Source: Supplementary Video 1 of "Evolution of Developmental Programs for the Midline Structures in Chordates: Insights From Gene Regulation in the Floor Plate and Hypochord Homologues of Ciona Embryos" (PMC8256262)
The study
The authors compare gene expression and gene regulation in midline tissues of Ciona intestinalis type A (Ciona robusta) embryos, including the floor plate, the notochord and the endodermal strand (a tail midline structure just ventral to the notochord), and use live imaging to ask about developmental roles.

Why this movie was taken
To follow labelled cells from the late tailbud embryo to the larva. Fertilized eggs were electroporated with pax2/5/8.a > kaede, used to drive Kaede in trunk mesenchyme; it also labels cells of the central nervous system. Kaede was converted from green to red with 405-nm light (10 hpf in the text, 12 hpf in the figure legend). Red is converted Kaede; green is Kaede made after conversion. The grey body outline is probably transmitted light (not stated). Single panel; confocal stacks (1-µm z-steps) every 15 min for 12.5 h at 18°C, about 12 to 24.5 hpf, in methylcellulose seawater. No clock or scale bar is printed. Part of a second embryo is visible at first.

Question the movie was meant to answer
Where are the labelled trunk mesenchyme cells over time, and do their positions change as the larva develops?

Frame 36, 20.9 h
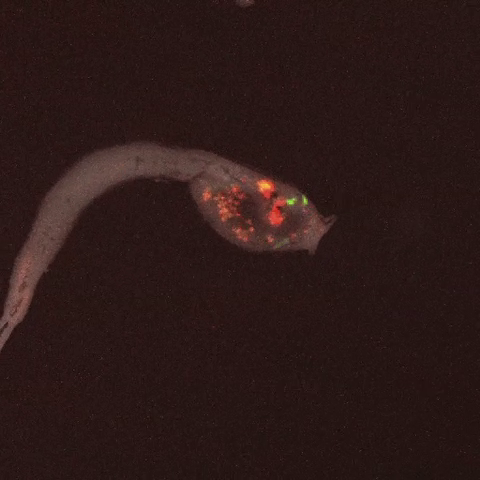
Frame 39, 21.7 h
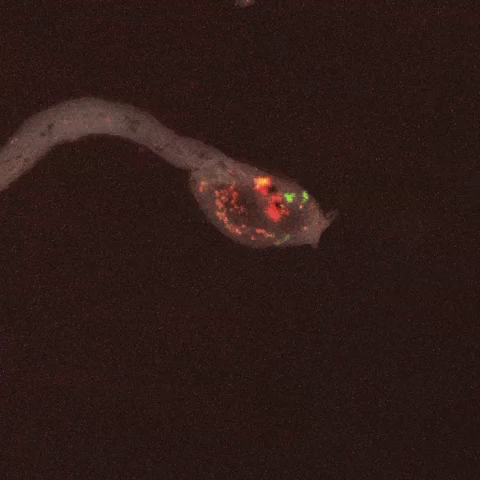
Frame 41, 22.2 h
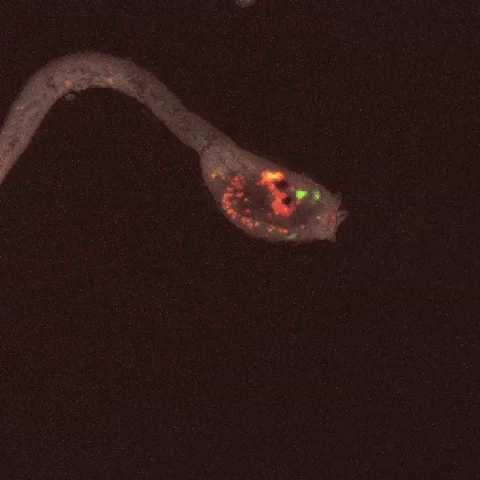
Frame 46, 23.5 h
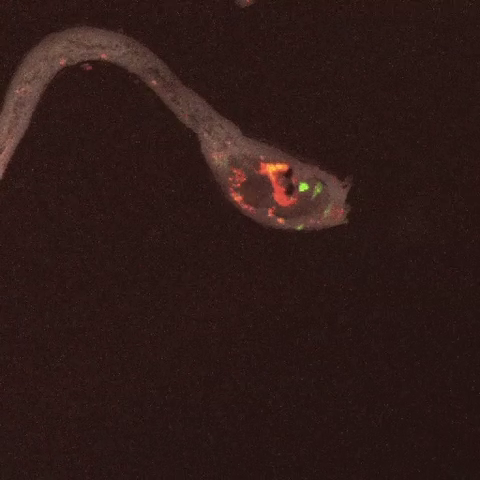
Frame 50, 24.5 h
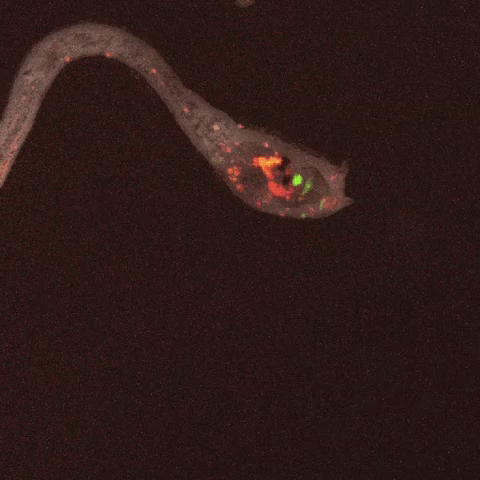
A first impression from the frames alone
Trunk mesenchyme probably enters the tail late, advancing and then stopping near resident labelled cells. Seen: a speck of converted Kaede appears at the junction at 22.5 h, lies farther along the tail through 23.0 h, slows, and nearly stops by 24.0 h about one spot-spacing short of the nearer old spot. The old spots keep their spacing, so bending is a weak explanation. Established: the endodermal strand runs ventrally in the tail, and germline and strand cells are known to move toward the trunk around metamorphosis. Traffic from trunk to tail along the same side would be the opposite direction. Inference: mesenchyme may use the strand or the space beside it as a path. The large first step and nearby loose material limit confidence.

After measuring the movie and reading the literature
Labelled trunk cells probably enter larval tail late
Near the end of this one-embryo movie a red-labelled speck, probably a trunk mesenchyme cell, moves from the trunk-tail junction into the base of the sea-squirt larva's tail and slows, and two more specks appear behind it; the paper's own figure already marks all three with arrows.

Does labelled trunk mesenchyme enter the larval tail late? Three tests that would settle it could not be run: there is no depth in the movie, no marker for the endodermal strand, and no second embryo. One test that could be run, the specks' position across the tail, went against a path along the ventral line.

What is seen is this. In 1 of 3 late specks the advance is clear. At 22.5 h speck A is at the ventral trunk-tail junction. Its distance to the nearer of two old tail spots falls from 113 to 47 px by 24.5 h while those spots stay 41 px apart, so bending or drift does not explain it. It moves fast for about 45 minutes, then creeps. A full stop is not shown.

The other two are weaker. B appears at 23.2 h, stalls, then jumps and ends about 13 px behind A; it is faint in between and its identity could change. C is seen in only two frames and lies farther from the old spots in the second. Because B closes on A, resident cells that halt newcomers are unlikely. A labelled speck also sat at the junction at about 17-19.6 h, so the boundary between early and late entry is not clean.

A starts on the ventral side but ends near mid-width, at 0.53 of tail width, while the old spots are at 0.86. Twisting of the tail could produce this. A loose piece outside the body is as red as A in one frame, so colour does not prove that A is a cell inside the larva; its smooth path within the tail outline is the better evidence.

My reading is that A is a mesenchyme cell moving into the tail, about 0.7. Guidance by the strand and the cause of slowing are untested.

The source paper already makes the main claim. It says that some labelled mesenchyme cells migrate into the tail along the endodermal strand, and Fig. 5D marks these three specks with arrows. What remains is the time course of one speck in one embryo. Its wording 'along the endodermal strand' goes beyond what this movie alone can show, since the Methods name only the pax2/5/8.a reporter for the time-lapse. Searches found no second report.

Faster imaging with a strand reporter and optical cross-sections, in several larvae, would show whether these cells are inside and which tissue they follow.

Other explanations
1. Bending, tilt or foreshortening: about 0.03 for the whole movement (old spots constant within about 2 px). Local tilt or twist could change a few px, so slow creep and a stop cannot be told apart, and twist may explain the lateral drift.
2. Loose material or a test cell on or in the tunic: about 0.17. FOR: loose pieces hang under the tail in frames 41-46, and one is as red as A in frame 46 (excess R,G,B 55,28,37 against 53,39,39), so colour alone does not separate them. AGAINST: A lies within the tail outline in every frame and moves smoothly one way; the loose piece lies at or beyond the edge (0.90-1.16).
3. Different cells coming into focus in turn: about 0.1 for A, about 0.4 for B and C. The first 26-px step of A is the weakest link.
4. Strand or germline cells moving trunkward: under 0.03 for A (opposite direction). C's single step toward the trunk is not enough to test this.

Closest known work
Nearest, opened: PMC8256262 (passages; Figs 5 and 6). Same embryo, same specks, same direction and reading. Left as new: only the time course of one speck (fast, then slow) and its drift from the old spots' ventral line.
PMC7578030 (passages): Ciona larval anatomy; mesenchyme mainly ventral-lateral trunk, strand in the tail; no entry into the tail in the passages read.
PMC10986139 (passages): ascidian tail fin; its reference list has a 1997 paper on test cell migration in Ciona larvae (not opened), relevant to rival 2.
PMC8718802 (passages) and PMC10923776 (passages): development table and tail regression; nothing on mesenchyme entering the tail in the passages read.
PMC8863375 and PMC4468421 (openings only): zebrafish angioblasts move to the midline; a different animal.

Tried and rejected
Redness alone: too blocky from compression, so red intensity and redness were combined. Whole-tail kymograph: its origin shifts in late frames, so O1 is the reference. Low detection threshold: fills the tail with texture peaks. Distance from the neck: dropped for late frames because the neck changes shape. Colour as a test of cell against debris: does not separate them in frame 46. Lateral position as support for the ventral-strand path: came out against it at the end. Early specks as a repeat: the only early advance is near background. Nine literature searches: no other report of trunk mesenchyme entering an ascidian tail was returned; search covers titles and abstracts of open papers only.

